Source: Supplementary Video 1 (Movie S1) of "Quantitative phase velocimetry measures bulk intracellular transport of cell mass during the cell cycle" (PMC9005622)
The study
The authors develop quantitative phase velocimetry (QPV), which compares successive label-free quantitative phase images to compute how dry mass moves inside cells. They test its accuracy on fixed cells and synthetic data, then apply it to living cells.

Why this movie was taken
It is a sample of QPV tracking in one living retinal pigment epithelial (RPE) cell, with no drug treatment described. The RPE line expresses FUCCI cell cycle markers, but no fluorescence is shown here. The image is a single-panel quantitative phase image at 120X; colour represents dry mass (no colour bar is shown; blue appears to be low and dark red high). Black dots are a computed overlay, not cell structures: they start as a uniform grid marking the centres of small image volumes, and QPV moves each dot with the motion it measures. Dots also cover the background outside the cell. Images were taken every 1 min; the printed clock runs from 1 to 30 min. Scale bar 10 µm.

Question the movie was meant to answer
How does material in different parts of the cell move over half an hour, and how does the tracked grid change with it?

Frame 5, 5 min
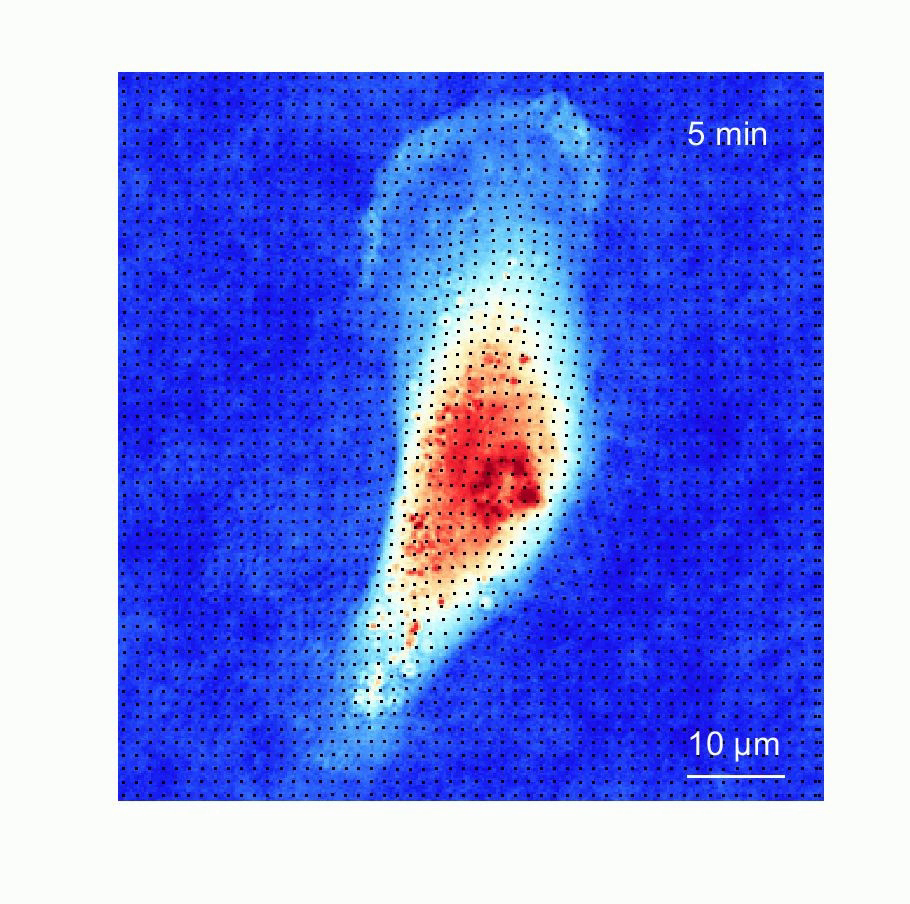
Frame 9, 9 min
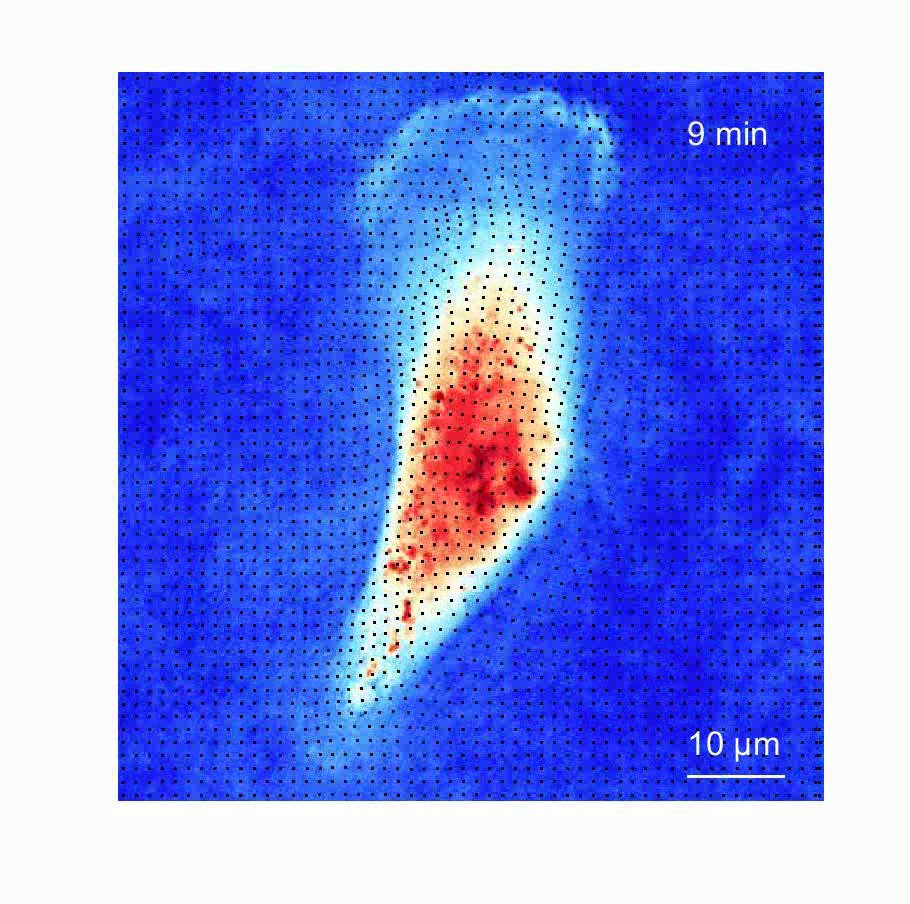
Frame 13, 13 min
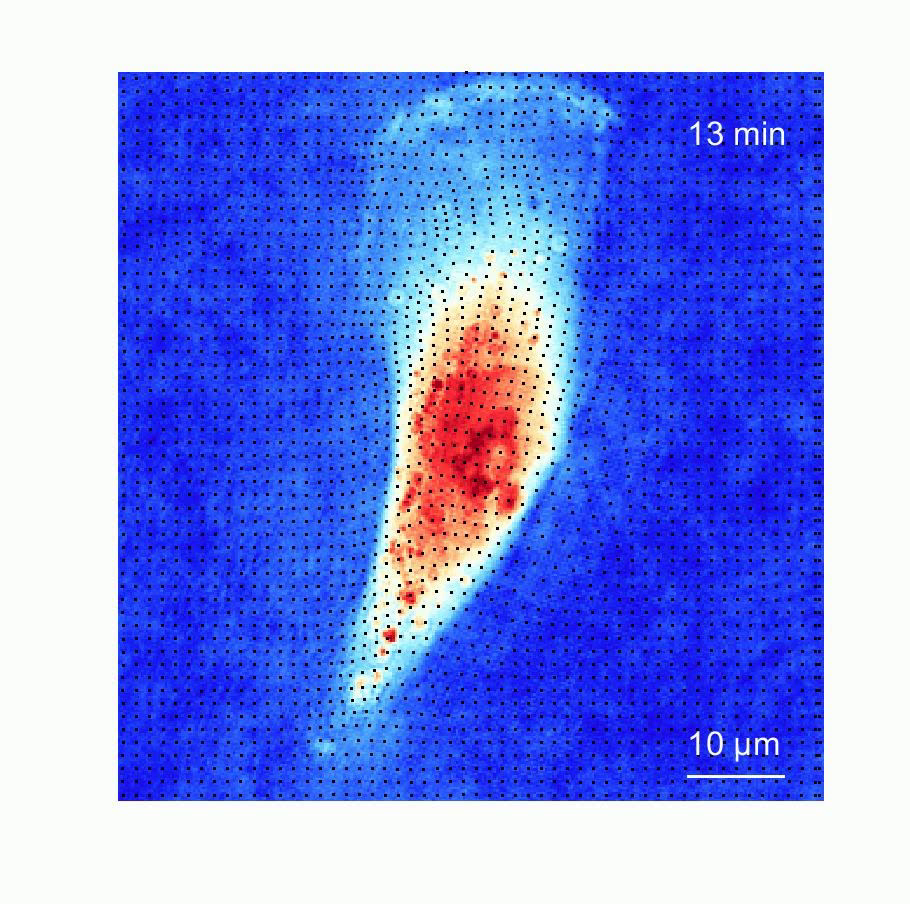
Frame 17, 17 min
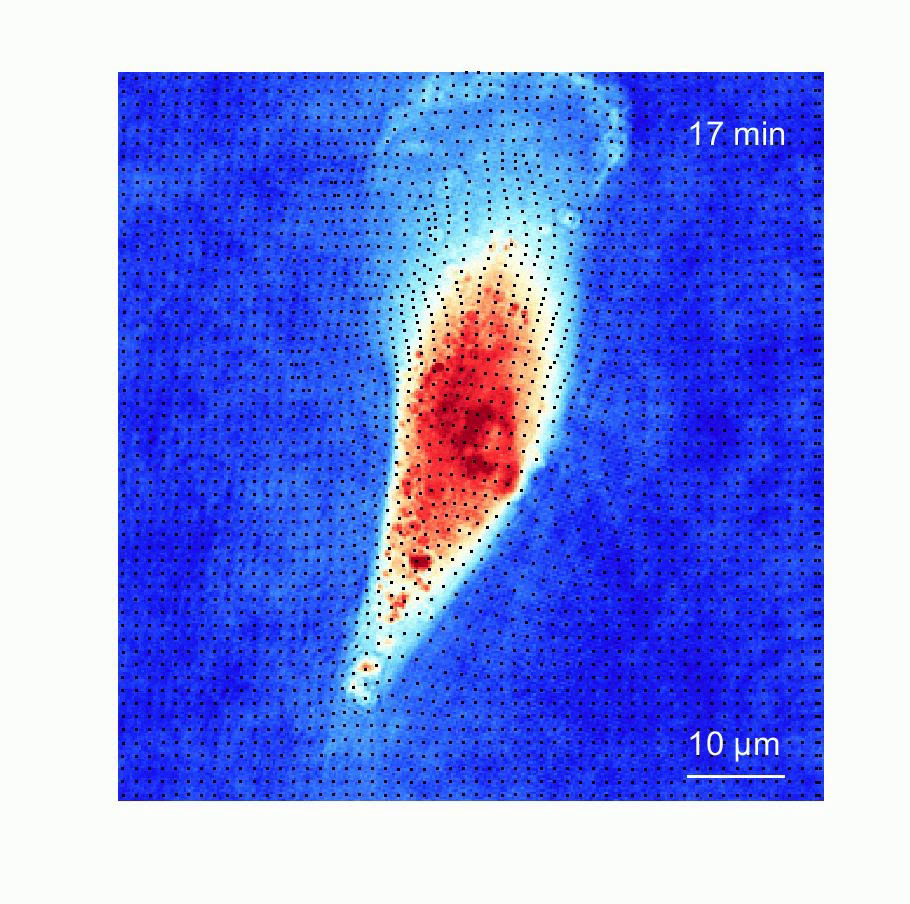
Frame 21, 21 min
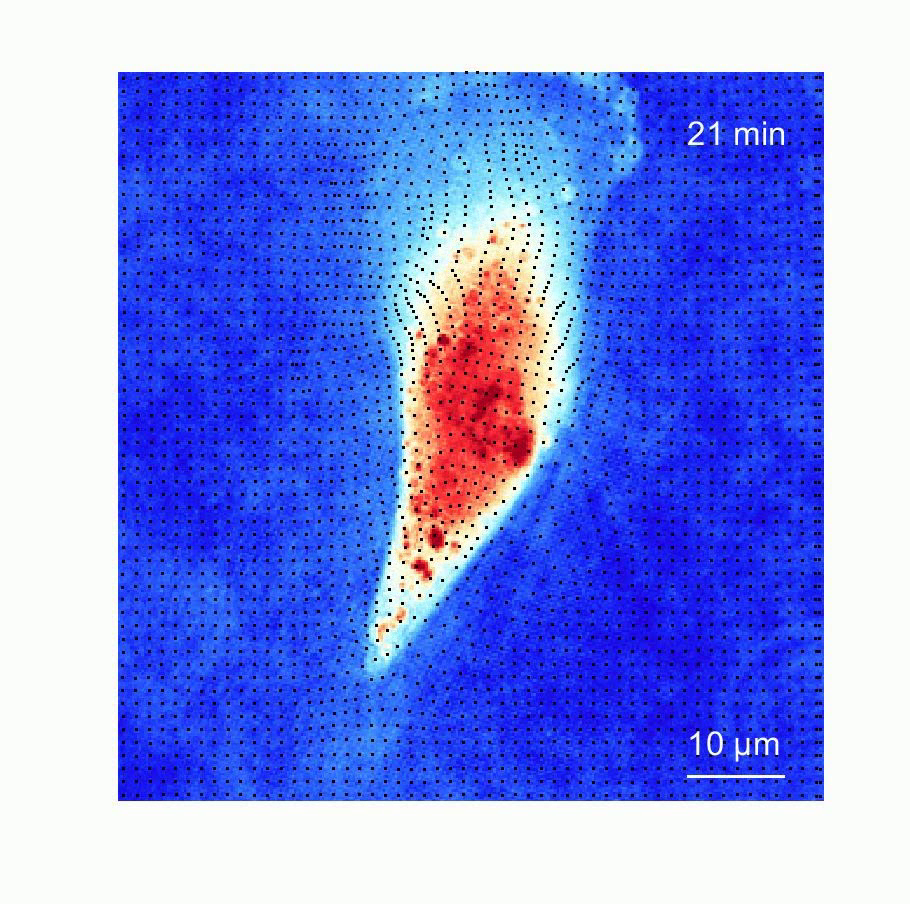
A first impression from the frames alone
The dense flank clump slips rearward while the surrounding body advances, as if an internal structure turns. From about 8 to 13 min the flank clump stays back or slips rearward by roughly 1–2 µm, while the adjacent round low-mass gap and an upper-flank granule move frontward. It then reverses and advances with the body. The hook's open side also changes from facing the tail early on to facing the flank or front later. This local counter-motion is hidden in coherent body transport. Nuclear rotation is known in migrating cells; whether this is a nucleus with nucleoli or a perinuclear organelle cluster is a guess. If real, it would show QPV detecting nuclear or organelle rotation without labels.

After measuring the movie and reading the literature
A dense clump slides back beside the nucleus
In one crawling cell, a dense clump near the edge of the nucleus slid backward once, over about five minutes, while its surroundings moved forward, but the texture around it did not turn, so this is local slippage and not evidence of a rotating nucleus.

What cannot be tested comes first: this is one event in one cell, in a projected, unlabelled image. The clump's identity, depth and cause are unknown. Movie S2 is the same cell, so there are 0 independent repeats.

A crawling RPE cell carries its dense centre forward. At its right flank is a dark-red hook around a low-mass gap, ending in a dense clump. The first reader saw the clump slip back while its surroundings advanced, and suggested that an internal structure was turning.

The slip is there. In 36 of 36 tracker settings the clump moved rearward between minutes 8 and 13, by a median of 12 px, while the bar across the gap and the lower-left mass moved 18 px forward and an upper-flank granule 13 px forward. The relative slip of about 30 px is 3.1 µm by this movie's scale bar, but the grid spacing and Movie S2's bar imply 2.2 and 1.5 µm. Background dots are still. Movie S2 shows the same direction in 3 of 3 template sizes. From minute 13 to 17 clump and body advance together. The clump has the largest residual of 43 tracked features, but several others also lag rearward, so it may not be moving alone.

The turn is not supported. With the clump masked, the surrounding texture shifts without rotating: 0 ± 3° in 32 of 32 fits, while the same fit recovered 6 of 6 imposed turns as small as 6°. Measurements that lean the other way are small or depend on the clump: 4.1° from QPV dots, 9° for minutes 8-10 with the clump included, and 6° for minutes 1-8 at low correlation. Out-of-plane roll is not excluded. The hook's opening changes mainly because its end shifts along the ring.

The paper's nuclear outline, aligned by eye, puts the hook and gap inside the nucleus and the clump on its rim. A perinuclear organelle cluster is plausible, not shown. The clump dims during the event, so a change of shape or height remains possible.

QPV dots at the clump moved forward. Averaging over a window of QPV's size removes most of the rearward signal in my test, so this is probably a resolution limit.

The paper does not report the event; Figs 1, 4, 5, S15, S16 and S18 were viewed, and low nuclear deformation in Fig 4e agrees with no turn. Label-free nuclear and organelle rotation is already published (PMC6922317), and perinuclear organelle repositioning in RPE1 cells is known (PMC7290758). What is left is one modest example of local slippage.

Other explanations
1. In-plane rotation of the nucleus or a rigid assembly in frames 8-13 (5%). For: about 40° turn of the lower-left-mass-to-clump line; 9° for 8→10 with the clump included; 4.1° from QPV dots. Against: 0 ± 3° in 32 of 32 masked fits, with 6 of 6 controls recovered.

2. Out-of-plane roll or tilt of a small sub-assembly (10%). For: clump dimming; one projected image cannot exclude it. Against: the surrounding pattern persists at NCC 0.90.

3. Overlapping organelles, mass redistribution or clump shape change imitating displacement (17%). For: dimming; the clump looks stretched or divided at frames 12-13. Against: 36 of 36 settings agree and step NCC is 0.93-0.98.

4. Drift, colour display or dot-overlay artefact (3%). Against: relative motion, still background dots, same direction in Movie S2.

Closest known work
Nearest: PMC6922317 (opened): label-free holotomography of mouse embryonic stem cells and preadipocytes reports rotation of the whole nucleus with nucleoli and lipid droplets, quantified by feature matching. Same: label-free detection of nuclear or organelle turning, the reader's proposed novelty. Differs: here there is no measurable turn; one clump shifts.

PMC7290758 (opened): in motile RPE1 cells Golgi and centrosome positions around the nucleus change with cell-cycle phase. Same cell type and perinuclear repositioning. Differs: labelled, and no minute-scale slip of a dense clump in the passages read.

PMC6237597 (opened): nuclear rotation in Caco-2 cells. PMC11014851 (opened): LVING, a QPI method in RPE and MCF7 cells; nothing on rotation in the passages returned. PMC3972233 (search result only): nuclear oscillation in glioma cells, not opened.

Left as new: one unlabelled example of a one-step rearward slip of a dense clump at the nuclear rim.

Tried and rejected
In-plane rotation by rigid registration: rejected for frames 8-13.

QPV dot curl: my dot tracking jumps the wrong way in steps such as 19→20, 20→21 and 24→25 and loses many dots at frames 8-11, so late cumulative angles are not used.

Gap tracker: drifts to a notch; used for direction only.

A special failure of QPV: weakened. If the QPV window is 15 camera pixels, it is about 49 display px by the grid. My own SSD test gave the clump +9 px with a 17-px window, about 0 at 45 px and -1 at 57 px, so spatial averaging removes most of the rearward signal; it did not reproduce the full forward motion of the dots.

"The clump moves alone": narrowed, because other tracked features also lag. Exact µm values: narrowed, because the paper's scale bars disagree.

